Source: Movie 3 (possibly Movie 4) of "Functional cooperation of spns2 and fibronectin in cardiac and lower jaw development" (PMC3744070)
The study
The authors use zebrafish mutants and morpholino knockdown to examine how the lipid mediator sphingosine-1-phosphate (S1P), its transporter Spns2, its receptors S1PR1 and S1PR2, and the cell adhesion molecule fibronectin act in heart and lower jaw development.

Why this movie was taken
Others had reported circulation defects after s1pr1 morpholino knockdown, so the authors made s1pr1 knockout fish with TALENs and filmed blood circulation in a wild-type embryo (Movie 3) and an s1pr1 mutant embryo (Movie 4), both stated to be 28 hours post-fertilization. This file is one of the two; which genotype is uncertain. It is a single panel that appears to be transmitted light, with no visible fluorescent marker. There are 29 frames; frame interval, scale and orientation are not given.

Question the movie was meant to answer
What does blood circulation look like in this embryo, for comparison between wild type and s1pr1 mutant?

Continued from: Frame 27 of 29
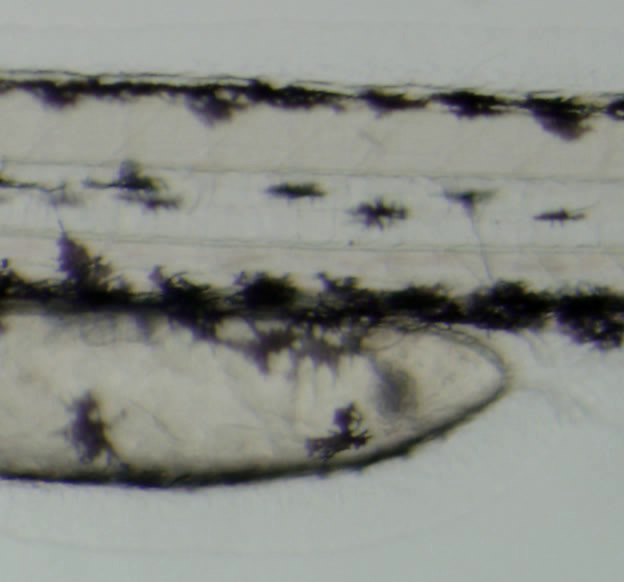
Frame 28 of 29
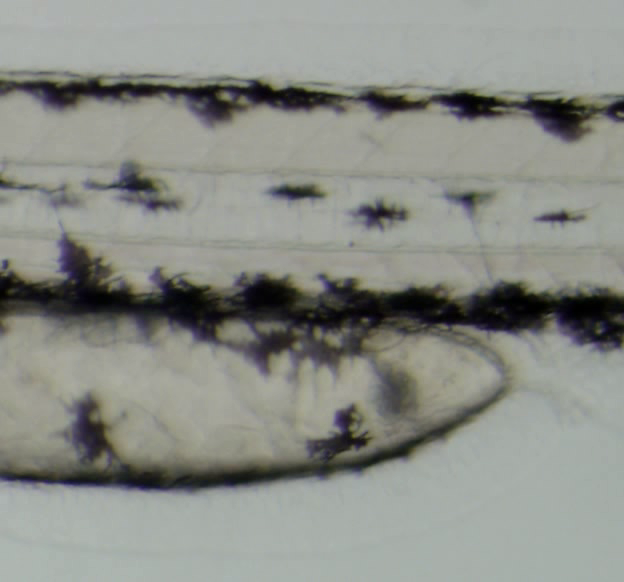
Red cells are probably passing along the venous path. A large dark patch has appeared between the ventral melanophores toward the head, at the level of the caudal or posterior cardinal vein and below the aortic strip, and it was not there one frame ago. The pigment cells beside it keep their shape, so it is more likely blood than moved pigment, although their dark edges make this path harder to read than the aorta.

In the dorsal aorta the lengthwise smears have gone, leaving an even, weak haemoglobin-like tint with a few small patches. The somite borders hold or sharpen slightly, so a simple loss of detail does not explain it. A clump fixed in the vessel should have stayed as clear as the borders, so the cells have probably moved on or blurred together, and compression may have averaged them away.

The streak in the mid-trunk intersegmental vessel is also gone, and fainter patches lie beside the notochord in two other segments. The muscle stays relaxed; direction, speed and pulse are unread.

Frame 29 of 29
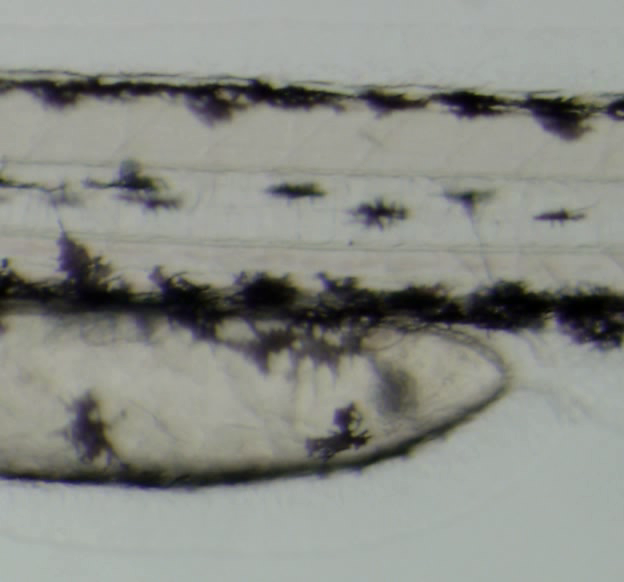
Red cells are still in the dorsal aorta as the movie ends. Several small patches, some drawn out along the axis, have returned beneath the notochord, where the strip was nearly even one frame ago. The somite borders do not soften, and the whole trunk shares only a slight shift. Single patches also lie on the lines of intersegmental vessels toward the head and toward the tail.

Across the movie, the aortic pattern is replaced from frame to frame while melanophores and muscle stay fixed, which fits flow and not a stalled column. Dark patches come and go in the dorsal muscle only along evenly spaced lines from aorta to back, about one per somite, so red cells travel the intersegmental vessels one or a few at a time. The venous path, partly hidden by ventral melanophores, darkens in the gaps between them, probably from returning cells.

The heart therefore pumps, and the aorta and its side branches are open. No cell could be followed with confidence, so direction, speed and pulse remain unread. The file's place in the series makes this the probable wild type; the flow alone would not.

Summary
In zebrafish, the heart sends red cells tailward through the dorsal aorta, just beneath the notochord, and veins below it carry them back; intersegmental vessels link the two through each somite. Endothelial cells line this loop, and in other work S1PR1 stabilises it. Here the trunk stays straight and relaxed throughout, without obvious haemorrhage or swelling. Melanophores and somite borders keep their pattern apart from very slight shared shifts, so muscle contraction did not stir the tissue.

Beneath the notochord, specks of red-cell size form a new pattern from frame to frame, changing five to eight times as strongly as the dorsal muscle. They are clearest in frames 3, 5, 7, 9, 16, 20, 22, 24 and 26 and smoothed in most frames between. The companion movie alternates on the same frames, so this is video coding and not the heartbeat. Single dark patches also come and go in the dorsal muscle, only along evenly spaced lines from aorta to back, about one per somite: these are probably lone red cells in intersegmental vessels (for example frames 6, 16, 18, 23, 24 and 27). Gaps between ventral melanophores darken briefly at the level of the vein, as in frames 11, 15 and 28.

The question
The movie shows a circulating embryo. Blood moves through the dorsal aorta and intersegmental vessels and probably returns in the vein, so the heart pumps and the vessels are open. No red cell was followed with confidence and the frame interval is unknown, so direction, speed and pulse were not measured. Smooth frames such as 25 do not demonstrate stasis. The two preceding files match Movies 1 and 2, so this is probably Movie 3, the wild type, and the next file the s1pr1 mutant. That companion shows the same changing specks in the aorta, a vein that is easier to see, and perfused intersegmental vessels. One embryo of each cannot compare flow rates, but loss of s1pr1 plainly did not stop circulation there. This agrees with later work, which reported no developmental defect in zebrafish s1p receptor mutants other than s1pr2 (Hisano et al. 2015, as cited in PMC5996577), despite knockdown effects on blood flow.

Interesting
First, the embryo looks older than 28 hours. Melanophores already form dorsal, lateral and ventral stripes, and most visible intersegmental vessels carry cells. In other work, most of these vessels are not perfused before venous sprouts connect to them (PMC6737902), which begins shortly after 30 hours (PMC6294260). Age matters because a mutant could recover or worsen. I am fairly confident of the mismatch; staging by head angle and fin buds, with a timed clutch, would test it.

Second, one lateral melanophore extends a long, thin process to the ventral stripe and keeps it throughout. It could be a migration trail, a contact with other melanophores, or a process following a somite border. The process is clear, its role a guess; hours-long imaging with membrane-labelled melanophores would tell.

Third, the intersegmental vessels appear only as rare, separate dark patches while the aorta shows many specks at once, so few red cells seem to enter each branch. Which branches are arterial and which venous cannot be read here. Faster imaging of gata1-labelled red cells in kdrl-labelled vessels, in genotyped siblings, would show the direction in each vessel and measure aortic flow.

